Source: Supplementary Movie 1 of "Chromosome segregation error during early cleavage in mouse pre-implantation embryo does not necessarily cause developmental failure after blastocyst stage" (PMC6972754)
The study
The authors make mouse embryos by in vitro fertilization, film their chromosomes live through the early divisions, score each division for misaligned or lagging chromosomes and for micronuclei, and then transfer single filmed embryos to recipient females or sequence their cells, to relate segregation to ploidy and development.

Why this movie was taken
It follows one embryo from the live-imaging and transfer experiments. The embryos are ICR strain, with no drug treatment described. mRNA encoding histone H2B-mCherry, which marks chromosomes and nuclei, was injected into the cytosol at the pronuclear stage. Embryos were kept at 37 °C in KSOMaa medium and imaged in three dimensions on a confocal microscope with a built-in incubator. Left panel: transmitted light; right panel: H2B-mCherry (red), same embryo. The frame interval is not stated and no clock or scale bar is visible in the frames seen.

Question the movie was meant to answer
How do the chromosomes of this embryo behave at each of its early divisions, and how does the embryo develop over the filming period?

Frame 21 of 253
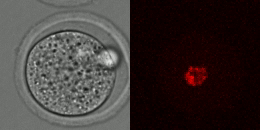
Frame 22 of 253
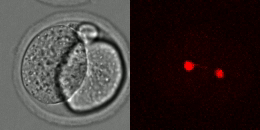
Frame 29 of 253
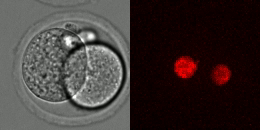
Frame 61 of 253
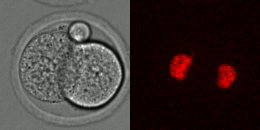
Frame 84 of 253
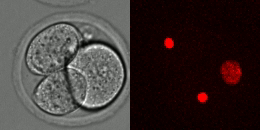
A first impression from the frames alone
Trailing chromatin from the first anaphase persists as a tethered nuclear spur through most of the two-cell cycle, then disappears with no visible micronucleus. Seen: a faint thread runs from one telophase mass toward its sister at frame 22. A spur is present on that nucleus at frames 29-65, is almost gone at frame 73 and is absent at frame 80. Established: lagging chromatin is often enclosed in a micronucleus. Inference: a late chromosome or arm may stay joined to the main envelope and be reabsorbed in interphase, a route that scoring only for separate micronuclei would miss. A rival reading is that the later spur is an envelope protrusion pulled out by the cytoskeleton, since it sits at the corner of a flattened nuclear face and is lost as that face rounds.

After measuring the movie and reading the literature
Late chromosome stays attached beside its nucleus, then vanishes
In one mouse embryo a sliver of chromosome material left behind at the first division stays against one nucleus as a small spur for most of the two-cell stage and can no longer be seen just before the next division, but the authors already marked this spur as a micronucleus touching the nucleus, and whether it was taken back in is unknown.

What cannot be tested comes first. Whether the spur was reabsorbed needs the original z-stacks at frames 70-82, and whether it shares the nuclear envelope needs a lamin marker. Neither is available, so only appearance and disappearance in projection are shown, in one embryo and one of its two nuclei.

At the first division a faint chromatin thread trails from the left daughter mass toward its sister (frame 22). As nuclei reform it shortens into a spur on the same nucleus, facing the sister. Measuring how far each outline sticks out in every direction, with the sister as control, confirms it: one direction only, drifting smoothly from about 14 to 45 degrees, while the sister never exceeds 2.25 px.

The course is less simple than first described. At frame 23 the material looks briefly detached. At 30-33 the spur is no larger than control bumps, so continuity there rests on position alone. It then lengthens, strongest at 43-66, and its length follows nuclear flattening (0.88). It fades from 67, is faint at 76-78 and unresolved at 79-80, before chromosomes condense at 82. A half-strength spur would have been detected; a quarter-strength one could be missed.

The early thread is very probably lagging chromatin. The later spur is most simply the same material, since the equally flattened sister has none; a purely mechanical corner remains possible. The cause of the loss is open. A rotation test found no turn until about frame 76, but the left nucleus then changes its internal pattern as the spur fades while the sister changes less. That leaves room for the spur to move out of profile, and I lowered the chance of re-entry.

The paper already deals with this. Fig. 4d marks the thread and the spur of this "born" embryo, treated as severity 4. The authors saw contact, not entry, and sequenced another contact case that was aneuploid in both blastomeres. The reader's claim that such cases escape micronucleus scoring is wrong here. In the other embryos of Movie 3 a sustained attached stalk appears in 1 of 7 severity-4 panels and 0 of 4 severity-1 or -2 panels; none is followed to the next division. Supplementary Figs 1 and 2 do not show the spur.

The nearest independent paper opened, PMC7618924, reports micronuclei re-entering the nucleus in 7% of cases in mouse blastocysts. Even the stronger reading would be one more case of a known minority fate. What is left is a time course and a loss from view that the authors did not describe.

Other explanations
1. Late spur is a point pulled out at the corner of a flattened nucleus, unrelated to the thread. For: no measurable spur at 30-33, then length follows flattening. Against: angle carries on from the thread, and the sister, equally flattened (eccentricity up to 0.7), has none. About 20% as sole cause.

2. Separate micronucleus that only touches the nucleus and then turns out of profile. For: detached patch at 23, authors' reading, knob in 3D, pattern change of the left nucleus as the spur fades. Against: none decisive. It differs from the best explanation only in envelope continuity, which H2B cannot show here.

3. Bleaching or dimming. Against: a half-strength spur would be detected at 79-81. Under 10%.

4. Noise or splice. Against: dozens of consecutive frames, one angle, one nucleus. Under 2%.

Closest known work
Nearest: PMC6972754 (source, opened). Same embryo and structure, read as a micronucleus in contact; discusses re-integration. Left as new: only the time course and loss from view in this one embryo.

Nearest independent paper: PMC7618924 (opened, passages). H2B imaging of mouse and human blastocysts: most micronuclei persist separately (93% mouse, 89% human); 7% and 11% reintegrate. Same: re-entry as a minority fate. Differs: blastocyst stage, separate micronuclei.

PMC3206950 (abstract only): micronuclei joined to the nucleus by a thin chromatin stalk; cultured cells, interphase budding.

PMC7502055, PMC9968706 (abstracts only): HeLa micronuclei mostly persist, some re-enter.

PMC4725495 (not in the open collection): title, cited in a check, reports unilateral inheritance of micronuclei in mouse embryos.

PMC5945782 (opened, passages): bovine embryos, micronucleus-like structures; no fusion in the passages returned.

PMC10875028 (opened, passages): review; passages returned concern cell fragments, not nuclear re-entry.

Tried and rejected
Opening-residue segmentation: too noisy, replaced by the polar outline with the sister as control. Free micronucleus: only isolated specks over frames 24-81. Stray piece at second mitosis: small projecting bits at 82 and 83, but the sister's prometaphase at 88-89 also has projecting arms, so nothing claimed. Fixed anchor at the spur tip: not shown; tip follows the nucleus in x (0.75), weakly in y (0.31). Flux (thread 1.3%, spur about 1.6% of the nucleus) not turned into DNA content, as the movie is a contrast-scaled projection. Rotation test: no turn before about frame 76, pattern change at the end; inconclusive but against the re-entry reading. Earlier probability of re-entry lowered because of it.

